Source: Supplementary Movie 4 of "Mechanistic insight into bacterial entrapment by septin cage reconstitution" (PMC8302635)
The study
The authors mix purified recombinant human septin complexes (SEPT2–SEPT6–SEPT7; septins are filament-forming cytoskeletal proteins) with live bacteria in a cell-free system, with no host cells present, and study whether and how septins interact with the bacterial surface.

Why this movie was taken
It is part of a set of live microfluidic recordings comparing bacterial species and septin versions. Here the bacteria are Shigella flexneri ΔrfaL, a mutant lacking the O-antigen part of lipopolysaccharide, producing cytosolic mCherry (red). The septin complex carries msGFP on SEPT6 (green), and this SEPT6 lacks its amphipathic helix domain (SEPT6ΔAH); a companion movie uses the wild-type SEPT6 complex. Bacteria were first grown in the chamber for 2 h at 37 °C in minimal medium, then septins (2.4 µM) were flowed in. Epifluorescence time-lapse, z-stacks of 10 planes, one image every 10 s; printed clock in min:s, from 00:00 to 05:00. What clock zero corresponds to is not stated. Scale bar 2 µm.

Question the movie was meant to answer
Does septin signal at the bacterial surface change over time when SEPT6 lacks its amphipathic helix, and if so, where and how fast?

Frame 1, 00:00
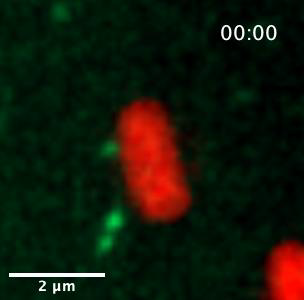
Purified human SEPT2-SEPT6-SEPT7 complexes are meeting living Shigella with no host cell between them, so any binding must come from the septins and the bacterial surface alone. In infected cells, septins are known to assemble into cages around Shigella, favouring micron-scale curvature such as poles and division sites. The complexes join end to end into filaments, and amphipathic helices, including SEPT6's, are thought to insert into lipid packing defects and help sense curved membrane. The ΔrfaL mutant lacks O-antigen, which probably leaves the LPS core and outer membrane more accessible. Removing the SEPT6 helix tests whether recruitment needs it; SEPT2 and SEPT7 could still contribute contacts.

At clock zero the surface is essentially bare. The central bacterium, a rod about 2.6 by 1.1 µm with no clear constriction, retains cytosolic mCherry, so its envelope appears intact, although fluorescence alone does not prove viability. The SEPT6-msGFP signal forms no rim or polar cap on it or on the partly visible neighbour. One faint septin punctum abuts its flank, and two brighter ones lie just off one pole, probably small septin assemblies formed in solution or stuck to the chamber. The dim, grainy signal elsewhere probably includes soluble complexes, a pool available for later binding.

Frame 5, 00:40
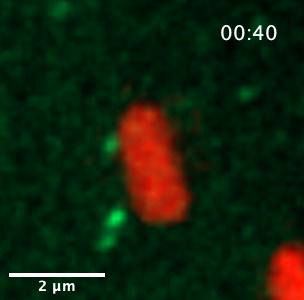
The septins have not begun to coat the bacterium over these 40 s: SEPT6ΔAH-msGFP still forms no rim, polar cap or band across the cell middle. The complexes may be touching the outer membrane and leaving again, but any such contacts are too few or too brief to build visible filaments.

The septin puncta beside the flank and near the pole keep their places. Freely diffusing particles this small should wander micrometres between 10 s images, so these are probably anchored, most likely to the chamber; the flank one could instead be held by the bacterium. None spreads along the envelope, so they are not acting as seeds for a coat so far.

The septin signal rises slightly by 00:40 in the medium and over the cell body alike, which fits more soluble complex or image-to-image variation better than surface binding. The bacterium keeps its rod shape and its mCherry, only slightly dimmer, probably from bleaching, so the frames show no sign of lysis.

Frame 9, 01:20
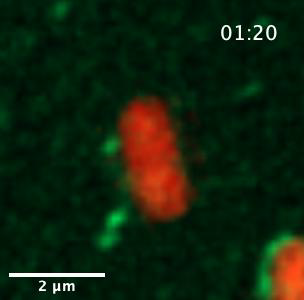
Septins lacking the SEPT6 helix are now assembling on both bacteria, strongly on the neighbour at the edge of the view and very weakly on the central cell. On the neighbour, SEPT6ΔAH-msGFP first shows along the flank at 00:50, extends around the visible pole by 01:10 and forms a nearly continuous rim by 01:20. The SEPT6 helix is therefore not strictly required for recruitment here; other septin contacts probably suffice. In related work on Shigella, septins bind lipid A, and mutants with shorter LPS expose more of it and bind more septin (PMC13732209). The rise is roughly steady, so independent binding explains it as well as cooperative capture would.

The central bacterium follows by about 20 s. A faint septin haze lies over its body and begins along both flanks from 01:10, mostly in the half nearer the off-pole puncta, with no rim yet. Onset thus differs little between the cells; the amount bound differs much more, perhaps through envelope state. The puncta show no obvious outgrowth. Because the neighbour is cropped, a polar cap cannot be told from a whole-cell coat. Both keep their mCherry, with no sign of lysis.

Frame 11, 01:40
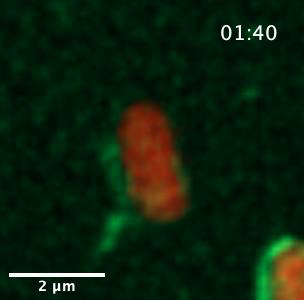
Septins on the central bacterium are condensing from a faint haze into a visible coat in the half nearer the puncta. SEPT6ΔAH-msGFP forms a strand along one flank by 01:30, a matching weaker line on the opposite flank, and by 01:40 a distinct patch over the body near that pole, so some septin probably sits on the upper or lower face. The near pole is only just above background and the far pole is not yet. Assembly therefore starts on the cylindrical wall at several places, not as a polar cap.

The strand runs between the flank punctum and the puncta near the pole, but septin also gathers where there is no punctum, so seeding by puncta is not needed. The strand lies slightly outside the mCherry; the companion wild-type movie shows an offset in the same direction on a bacterium lying at another angle, so channel misalignment is the likely reason.

The neighbour's coat keeps brightening along flank, pole and body, as expected if complexes keep adding. mCherry dims in both cells at 01:40 together with the puncta, while the view shifts slightly, so focus is likelier than lysis.

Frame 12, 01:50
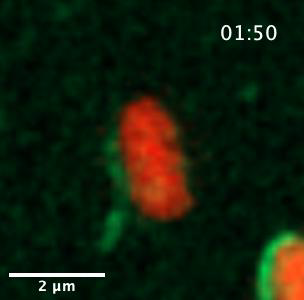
Septins continue to bind slowly on the central bacterium over these 10 s. SEPT6ΔAH-msGFP rises a little on both flanks, including the half away from the puncta, and over mid-cell, and the first trace appears at the far pole. These gains are small and partly reflect recovered focus, but they also exceed the well-focused image at 01:30, so binding is progressing rather than stalling or reversing. The strand looks fainter in the overlay mainly because the bright mCherry beside it hides weak septin signal.

The strand still trails toward the septin puncta off the pole. Septin has now appeared along both side walls and over the body, which favours a sparse coat over the whole envelope more than a single filament bundle lying beside the cell.

The neighbour's rim is clearly stronger than at 01:30, so its coat is still growing several times faster than the central cell's. The two bacteria share the same septin solution, so some difference in their envelopes or early nucleation probably sets the rate.

mCherry brightens again in both cells. Leaked protein could not be restored this fast, so the earlier dimming was not lysis.

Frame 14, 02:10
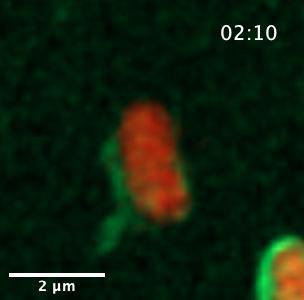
Septins are holding on both flanks of the central bacterium: a SEPT6ΔAH-msGFP line hugs the envelope on the side away from the puncta, in the half nearer the puncta, at 02:00 and 02:10, as it already did at 01:40. With the patch over the body near the same pole also persisting, this is a real coat, thin and uneven. Both poles carry weak signal, the near one more than the far one. The neighbour, by contrast, went from first signal to a nearly continuous rim in about 30 s.

The first strand reaches from the flank punctum toward the two puncta off the pole. It looks continuous when mCherry is dim and broken when mCherry is bright, so focus and masking in the overlay probably explain its apparent fading. In work on a related Shigella LPS mutant, septins formed short, separate filaments running nearly around the cell's girth (PMC13732209). If that holds here, a line along the flank would be many small assemblies seen edge-on, not one filament lying lengthwise.

The neighbour's rim continues to brighten around flank and pole. Both bacteria keep their shape and mCherry.

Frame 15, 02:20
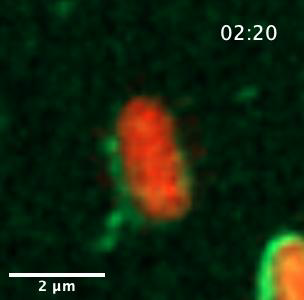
Septins now surround the whole outline of the central bacterium, thinly and unevenly. SEPT6ΔAH-msGFP on the flank away from the puncta is clearly stronger than at 02:00, the patch over the body near the near pole is brighter, the near pole has about doubled, and the far pole carries weak but definite signal. The side walls still hold most of the septin, so binding is spreading to the poles later than to the cylinder, on a time scale of tens of seconds. In the overlay the bright mCherry hides much of this, and the first strand again looks broken for the same reason.

Weak signal joins the near-pole punctum to the envelope, a possible contact between an assembly formed in solution and the coat.

The neighbour's rim also brightens, so both bacteria are still adding septin but at very different rates. Bacteria and puncta shift together by about 0.06 µm, a movement of the whole field that says nothing about what holds the puncta. A small septin particle away from both cells has stayed in nearly the same place since before the coats formed, so it is probably stuck to the chamber.

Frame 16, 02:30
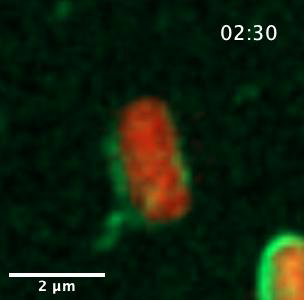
Septins are still adding slowly to the central bacterium, strongest in separate patches. On the flank away from the puncta, the SEPT6ΔAH-msGFP line sharpens into a brighter spot in the half nearer the puncta, and signal toward mid-cell rises too. The patch over the body near that pole, present since about 01:40, is especially distinct, probably because it lies on the upper or lower face and this focal position favours it. Both poles keep their weak signal, the near pole somewhat more than the far one. A thin coat with several brighter patches fits many independent binding or nucleation sites better than one front advancing from a pole.

mCherry is dimmer in this image, which makes septin over the cell easier to see in the overlay, so the contrast there exaggerates the gain.

The first strand again looks more continuous as mCherry dims, and the off-pole puncta appear joined. The neighbour's rim still rises slightly along flank and pole, so its surface is not yet full. The small particle away from both cells keeps its place, as expected if it is stuck to the chamber.

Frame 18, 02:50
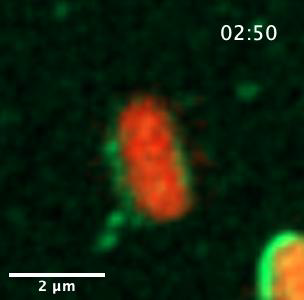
Septins are thickening a thin coat that now covers the whole outline of the central bacterium, strongest on the two flanks. On the side away from the puncta, SEPT6ΔAH-msGFP gains along mid-cell and the line looks smoother, as if neighbouring patches are merging. The first strand stays nearly continuous at 02:50 although mCherry is bright, and it follows the cell toward the shoulder of the near pole, beside the two separate off-pole puncta, so an envelope-bound coat is far more likely than a bundle bridging the puncta. The patch over the body near that pole remains in the septin signal at 02:40 and 02:50, partly hidden by mCherry at 02:50.

Both poles hold septin at less than half the strength of the flanks, so neither bears a cap. Septin in infected cells usually gathers first at poles or division sites (PMC6299245); this cell shows the reverse order.

The neighbour's rim continues to gain and begins to reach the top of the display range, so from here its rim brightness understates further addition. Both bacteria retain mCherry, with no sign of lysis.

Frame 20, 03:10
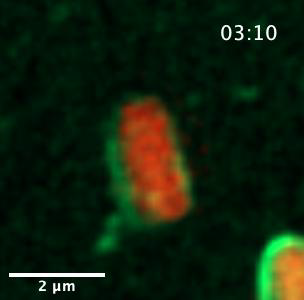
Septins now form a closed, though uneven, outline around the central bacterium. At 03:00 SEPT6ΔAH-msGFP can be followed along both flanks and across both poles, and at 03:10 the same pattern holds although the image is slightly softer. Both flanks have strengthened since 02:50. The two poles are about equally weak, roughly half the flanks, so the coat is not growing toward one pole in particular. The near pole looks better covered in the overlay mainly because the septin image sits slightly to that side of the mCherry, which exposes septin there and hides it at the far pole.

The first strand is unbroken, and the flank punctum no longer stands out from it, perhaps because septins have filled in around it or because focus has softened it. The strand's end leaves the off-pole puncta and follows the cell, as an envelope coat should. The patch over the body near the near pole persists.

The order, cylinder first and poles tens of seconds later, fits many small assemblies spreading or accumulating on the wall. The neighbour's coat remains far stronger and shows little further gain in these 20 s.

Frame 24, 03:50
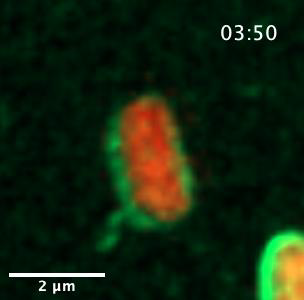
Septins are now filling in the poles of the central bacterium. Over these 40 s SEPT6ΔAH-msGFP roughly doubles at the near pole and rises by more than half at the far pole, while the flanks gain more modestly. The far pole is only a little weaker than the near one, although mCherry hides it in the overlay. The first strand runs from the far-pole shoulder to the near pole and curves around it, and the opposite flank's line reaches the far-pole half. Poles therefore catch up after the side walls, as expected if septins keep binding wherever envelope is still free.

At the near-pole shoulder the off-pole puncta touch the coat as a short tail, forming a fork; whether filaments connect them cannot be resolved. These puncta and the particles away from the cells have lost up to half their brightness since the start, probably through bleaching or gradual loss of septin, so the coats are growing despite that decline. Septin over the body near the near pole remains, now more diffuse.

The neighbour gains septin over its body too, but more slowly than in its first two minutes. Both cells keep their mCherry and shape.

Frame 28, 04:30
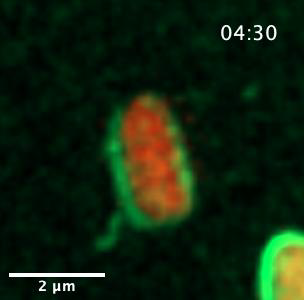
Septins are now thickening the side walls of the central bacterium more than the poles. SEPT6ΔAH-msGFP rises by about a fifth on both flanks, while the near and far poles stay close to their level at 03:50. The coat has already surrounded the cell, so what changes is its density, not its closure. At the near pole the strand makes a smooth curve and looks lopsided, partly because septin and mCherry images are slightly offset. The opposite flank's line is patchy and extends into the far-pole half. The patch over the body near the near pole also strengthens, so septin keeps accumulating on the upper or lower face.

The off-pole tail keeps its place, but its contact with the coat varies from image to image.

The neighbour's coat is levelling off: septin over its body, where the display is not clipped, hardly rises, whereas mCherry falls by about a tenth. The growing ratio of septin to mCherry there therefore comes mostly from mCherry loss, probably bleaching. Its binding sites may be nearly filled, or bleaching may now offset new binding. Both cells keep their shape.

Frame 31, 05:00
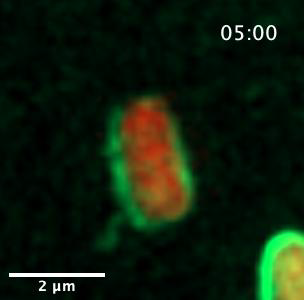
Septins keep a continuous but uneven coat on the central bacterium to the end, and its growth slows. SEPT6ΔAH-msGFP changes little overall on flanks and poles over the last 30 s, apart from image-to-image variation. The flanks remain the strongest, and the near and far poles carry roughly half to two-thirds of the flank signal, so both poles are covered, though thinly. The line away from the puncta alternates between smooth and patchy, and the first strand shows a small break beside the flank punctum at 05:00, so neighbouring assemblies have probably not fully merged. The patch over the body near the near pole persists through all four images, supporting septin on the upper or lower face.

The neighbour's strong rim holds, clipped by the display, and septin over its body rises only slightly while mCherry keeps falling. Its coat is near a plateau, still more than twice as strong as the central cell's.

Septins without the SEPT6 helix can thus coat this mutant, within tens of seconds on one cell and over minutes, more thinly, on another. Whether the helix alters speed or polar preference requires comparison with wild-type complexes on many cells.

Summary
Purified septin complexes bind the bacterial surface directly, with no host cell present, and build up there over minutes. At 00:00 both bacteria are bare, and the only septin assemblies are a few puncta that keep their places. On the neighbour, SEPT6ΔAH-msGFP appears along the flank at 00:50, rounds the visible pole by 01:10 and forms a nearly continuous rim by 01:20. The rim strengthens quickly until about 03:00 and then slows toward a plateau, although display clipping hides some late gain. The central bacterium starts only about 20 s later: a faint haze lies over its body and flanks from 01:10, lines on both flanks and a patch over the body are distinct by 01:40, weak signal surrounds the whole cell by 02:20, and the outline is closed at both poles by 03:00. The coat then thickens, with the poles filling in between 03:10 and 03:50, but it stays uneven and thinner than the neighbour's. Septin shows less in the overlay than it should, because bright mCherry masks it. Both bacteria keep their shape. Their mCherry falls by roughly a fifth, probably through bleaching. No lysis is seen.

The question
Yes: surface septin increases without the SEPT6 helix, so the helix is not strictly required for recruitment to this mutant. On the neighbour a rim forms within about 30 s of first detection and covers the flank and visible pole (01:20, 01:40). On the central bacterium signal begins on the side walls and body, reaches the poles about 20–30 s later, and grows roughly four times more slowly on the displayed scale, over about 3.5 min (01:40, 02:20, 03:00, 03:50). The limits are two cells, one cropped, varying focus and an unknown septin arrival time. The companion wild-type movie shows one cell whose rim appears at about 00:50 and encloses it by about 01:30, within the range of these two cells; its display scale changes, so amounts cannot be compared. The companion E. coli movie shows septin in the medium without coating the bacteria. The helix's normal contribution to speed or placement therefore remains open.

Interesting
First, two bacteria in the same septin solution start within about 20 s of each other but bind very different amounts. A difference in envelope state, such as exposed lipid A, would fit, because mutants exposing more lipid A bind more septin (PMC13732209). The difference is clear; its cause is unknown. Lipid A staining or a membrane-potential dye scored on many cells would test this.

Second, septins on the central bacterium cover the side walls before the poles, and the poles stay weaker to the end. In infected cells septins usually go first to poles or division sites (PMC6299245). Losing the helix could weaken polar preference, but the neighbour's pole is nearly as strong as its flank, so one cell does not settle it. Purified septins on a related mutant form short filaments running nearly around the girth (PMC13732209), which might suit the cylinder better. Compare wild-type and ΔAH complexes on many cells with 3D super-resolution.

Third, the neighbour's coat slows after about 03:00 while the central cell still gains, so the solution was not simply exhausted. Its binding sites may be filling, or bleaching may offset new binding, since the puncta and free particles lose up to half or more of their brightness. My confidence in site filling is moderate to low. Varying septin concentration and imaging rate would separate these. The first strand's displacement from the mCherry, about 0.1 µm, is probably not biological: the wild-type movie has an offset in the same direction on a differently oriented cell.

